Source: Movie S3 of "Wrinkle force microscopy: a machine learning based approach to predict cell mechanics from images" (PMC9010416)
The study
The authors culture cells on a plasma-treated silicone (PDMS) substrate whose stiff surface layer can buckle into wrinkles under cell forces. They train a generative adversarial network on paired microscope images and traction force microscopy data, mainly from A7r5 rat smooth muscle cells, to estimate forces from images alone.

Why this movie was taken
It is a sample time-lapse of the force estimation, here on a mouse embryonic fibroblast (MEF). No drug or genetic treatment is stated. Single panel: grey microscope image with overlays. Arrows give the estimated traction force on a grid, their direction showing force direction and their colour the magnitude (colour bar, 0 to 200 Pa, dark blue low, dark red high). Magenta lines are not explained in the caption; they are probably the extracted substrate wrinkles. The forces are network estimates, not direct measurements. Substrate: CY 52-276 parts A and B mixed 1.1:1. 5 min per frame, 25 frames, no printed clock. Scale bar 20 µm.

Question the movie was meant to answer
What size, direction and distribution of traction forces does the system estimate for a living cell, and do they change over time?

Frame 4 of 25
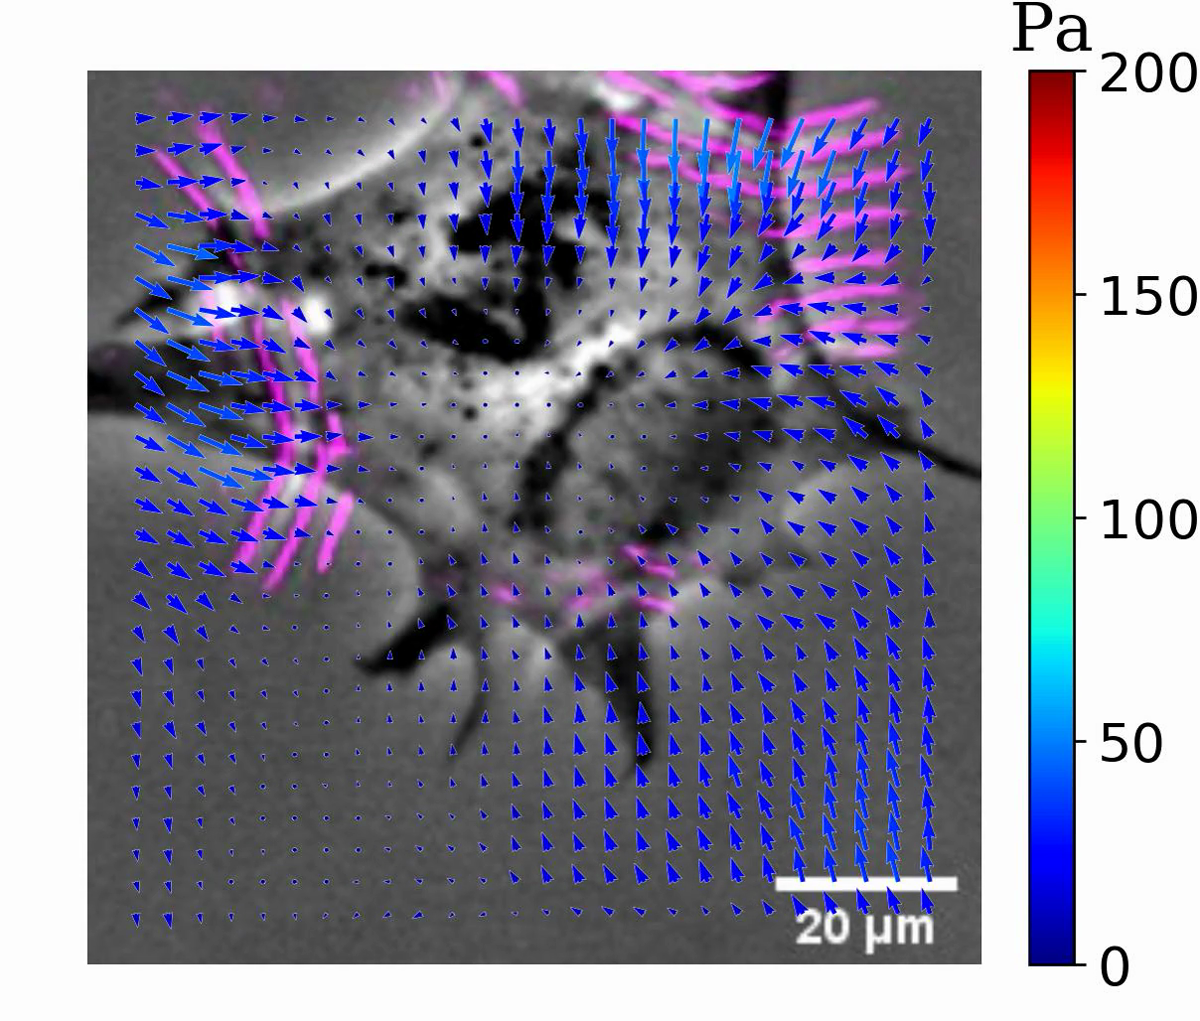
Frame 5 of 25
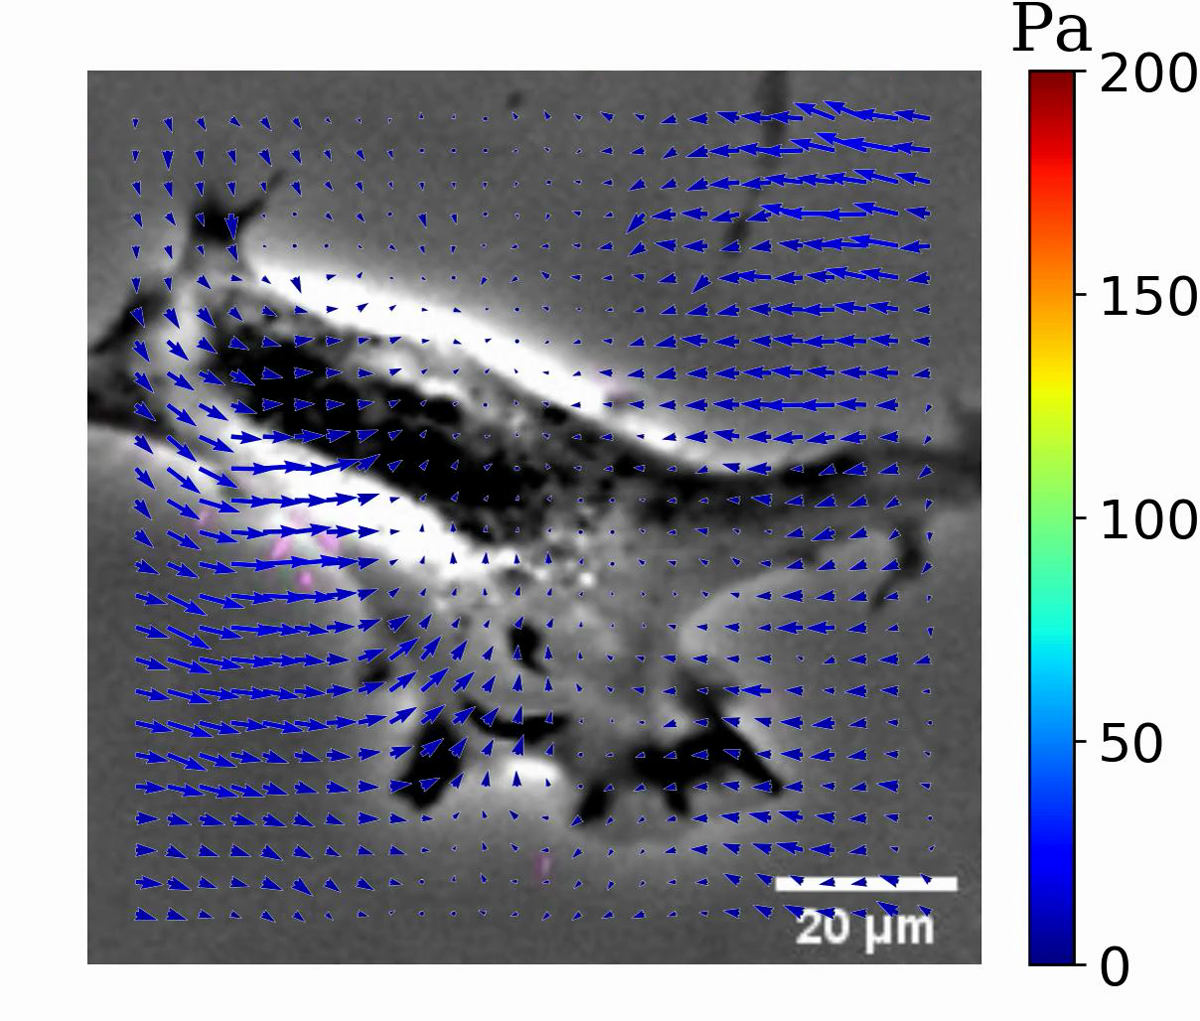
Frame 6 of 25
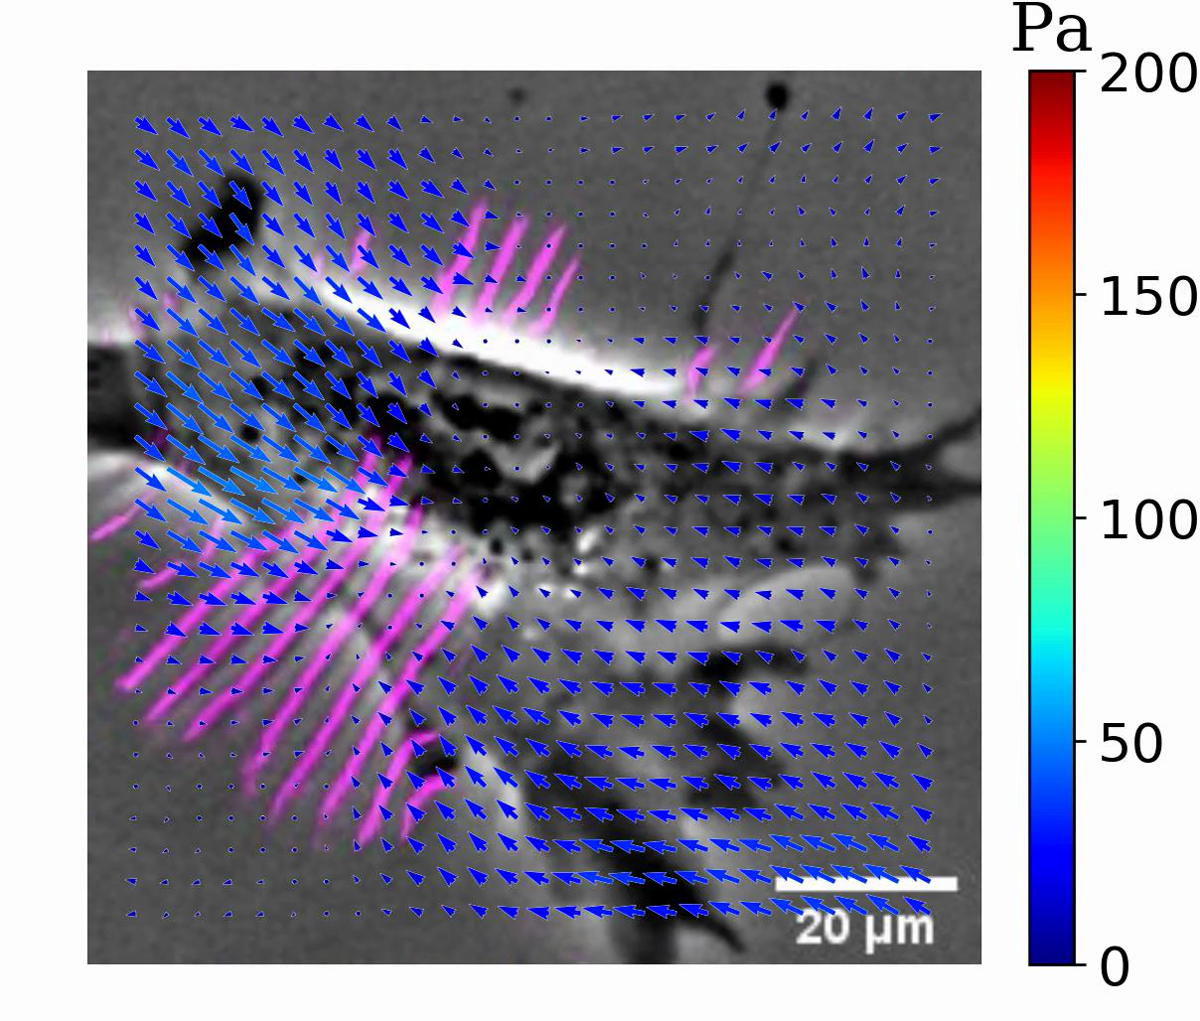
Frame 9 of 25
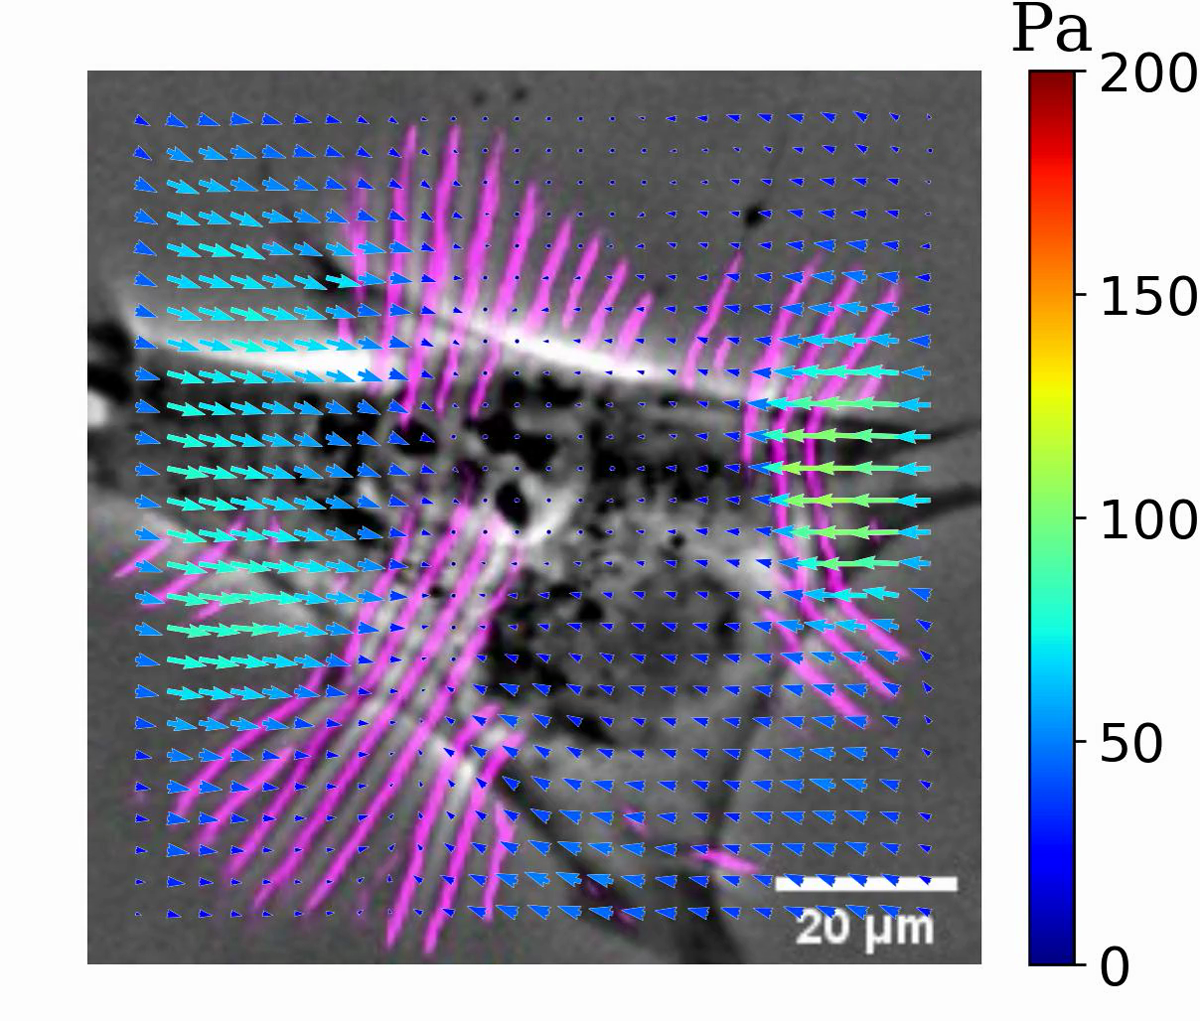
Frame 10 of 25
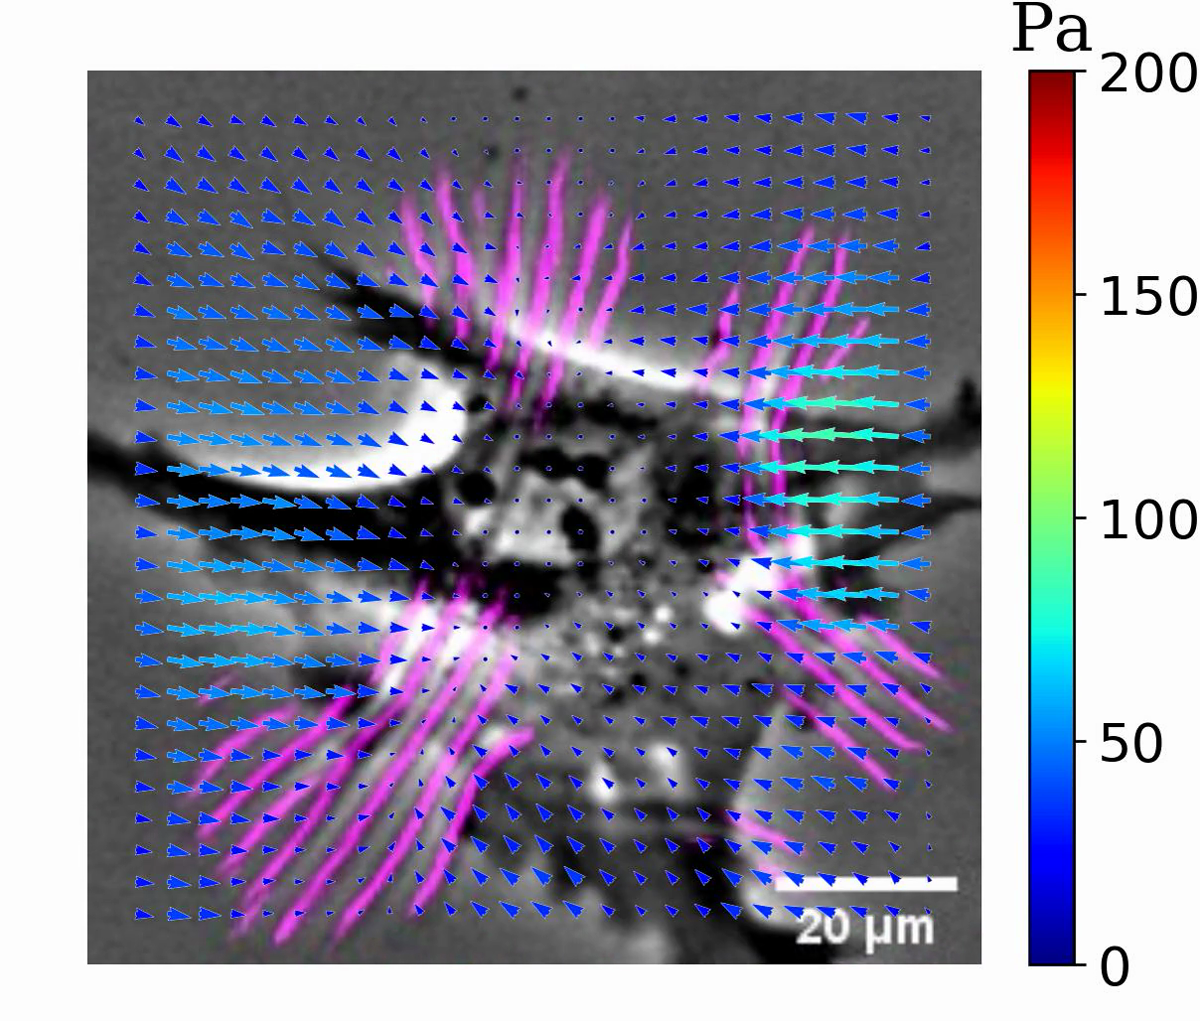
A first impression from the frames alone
Estimated traction often falls before the matching margin visibly retracts. Seen: far-edge traction peaks near 80 Pa in frame 3 and eases to about 50 Pa in frame 4, before the edge is gone in frame 5. Broad-arm traction falls from about 145 Pa (frame 7) to about 105 and then 85 Pa before the deep slip in frame 10. Side-arm traction drops in frame 16 before the notch in frames 17-18. Lobe traction declines for several frames before one process retracts in frames 24-25. Inference: anchors may weaken progressively or myosin may relax first, with visible recoil coming after. If so, traction easing would be an early warning of detachment, not only its consequence. Limits: few events, 5 min sampling, and the eased pull in frame 22 produced no slip of the arm itself. The network may also be reading subtle image changes at the margin.

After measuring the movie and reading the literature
Estimated pull does not reliably forewarn edge retraction
In this single fibroblast movie the computer-estimated pulling force dips around four edge retractions, but only one of the four shows a possible clear lead, and similar dips are common at other times, so an early warning is not shown.

What is missing comes first. A lead of force over retraction needs margin tracking, a comparison of retraction after falls and after no falls, and measured force at finer time steps. Margin segmentation failed, and the rest cannot be had from this movie. I therefore timed landmarks for the four events named by the first reader.

A migrating fibroblast pulls on a few anchors and at times lets go. The estimated pull does fall around these events: 72 to 48 Pa at the far edge (frames 3-4), 134, 93, 80, 55 in the broad arm (7-10), 125 to 88 in the right arm (15-16), and 104 to 51 in the lower lobe (19-25). The order is the weak part. In two of four events visible change starts in the same 5-minute step as the fall: the broad arm's spike moves about 5 um and its upper edge about 2.7 um from frame 7 to 8, and the notch brightens at 15-16. One of four, the far edge, lies at or beyond the crop and cannot be tested. One of four, the lobe, may show a lead of 5 to 10 minutes, with its process tip near the crop edge.

Several measurements go against my reading. The broad arm's largest slip, about 12 um, follows two steps of falling force. The notch keeps growing after the fall. Left and right arms change in opposite directions at 7-8. In Movie S1 the border regions barely move together (mean r 0.11).

Still, falls are common. Of 142 loaded border steps in this movie 58% are falls and 27% exceed 15%; 63% of three-step windows contain such a fall. Finding one before a retraction is weak evidence. The network's magnitude error is 38-41% and larger at image edges, where these anchors lie.

Two of three sister movies hold an apparent counterexample, judged by eye. In S1 force climbs 115, 117, 193 Pa, then drops to 40 as wrinkles vanish; in S2 it rises 53, 87, 113 while a nearby spike shortens. Neither margin was measured; S4 was not scored.

Seen: falls around retractions in one cell. Inferred: force and shape fall together, sampled too slowly to order. Untested: anchor weakening and myosin relaxation. The source figures and text opened contain no timing analysis. The nearest paper opened, PMC12494029, reports force oscillation before adhesion disassembly with measured single-adhesion force. Nothing established here is new beyond one possible event.

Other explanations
(a) Real unloading before detachment (about 15%). For: lobe (1 of 4 events) and the broad arm's late main slip. Against: the spike and upper margin of the arm already move at 7-8; S1 lower-left force 115, 117, 193 Pa in frames 10-12 then 40 as its wrinkles vanish (margin retraction there not measured); S2 left-region force 53, 87, 113 in frames 10-12 while a nearby spike shortens (the region is not the spike alone, and force falls to 78 and 57 as shortening continues).
(b) Network error alone (about 8%). For: flat-background nodes reach 89 Pa in frame 7 (approximate mask); S1 frame 12 estimate jumps while wrinkles look thinner. Against: raw wrinkles are absent in frame 5 when the whole-field maximum is only 15 Pa, so the estimate tracks something real. Measured traction in Fig. 5 also extends beyond the cell body, so off-cell arrows are not proof of error.
(c) Stage shift or splice (about 2%). Registration is mostly within 2.5 half-px for frames 5-25; fits at 16-18 failed (floating debris); frames 1-4 were not registered. The 4-5 step has the largest frame difference (29.5), so a longer gap there is not excluded.

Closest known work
Nearest opened: PMC12494029 (passages). Single-adhesion force on micropillars oscillates with FAK activity (force-rate period about 5 min) before adhesion disassembly. Same: force dynamics before adhesion loss. Differs: measured force at single adhesions, oscillation rather than easing, no margin timing in the passages read. A 5-min period would be aliased by 5-min frames (inference).
PMC8942371 (opened, abstract passages): RhoA-GTP high before retractions; local Rac1 changes precede similar traction changes.
PMC11217342 (not opened, search abstract): adhesion sliding is preceded by a local increase of traction, opposite in sign to the proposal.
PMC13192779 (not opened, search abstract): fibroblasts switch between force states.
PMC9010416: source paper. Left as new: nothing established, only one possible event.

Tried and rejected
Cell-margin segmentation failed in main and S2 (outline jumps to frame border or nucleus), so no lagged cross-correlation and no retraction rate after falls versus non-falls. Far-edge timing untestable. Phase correlation failed at 16-18. First decoding gave no output, replaced by a check, whose grid spacing (31.75 px) was slightly over the measured 31.5 px, up to about 8 px offset at the far side. Arrow length was not used as a force measure (lengths do not follow colour between frames). Landmarks were chosen by eye after seeing the movie.

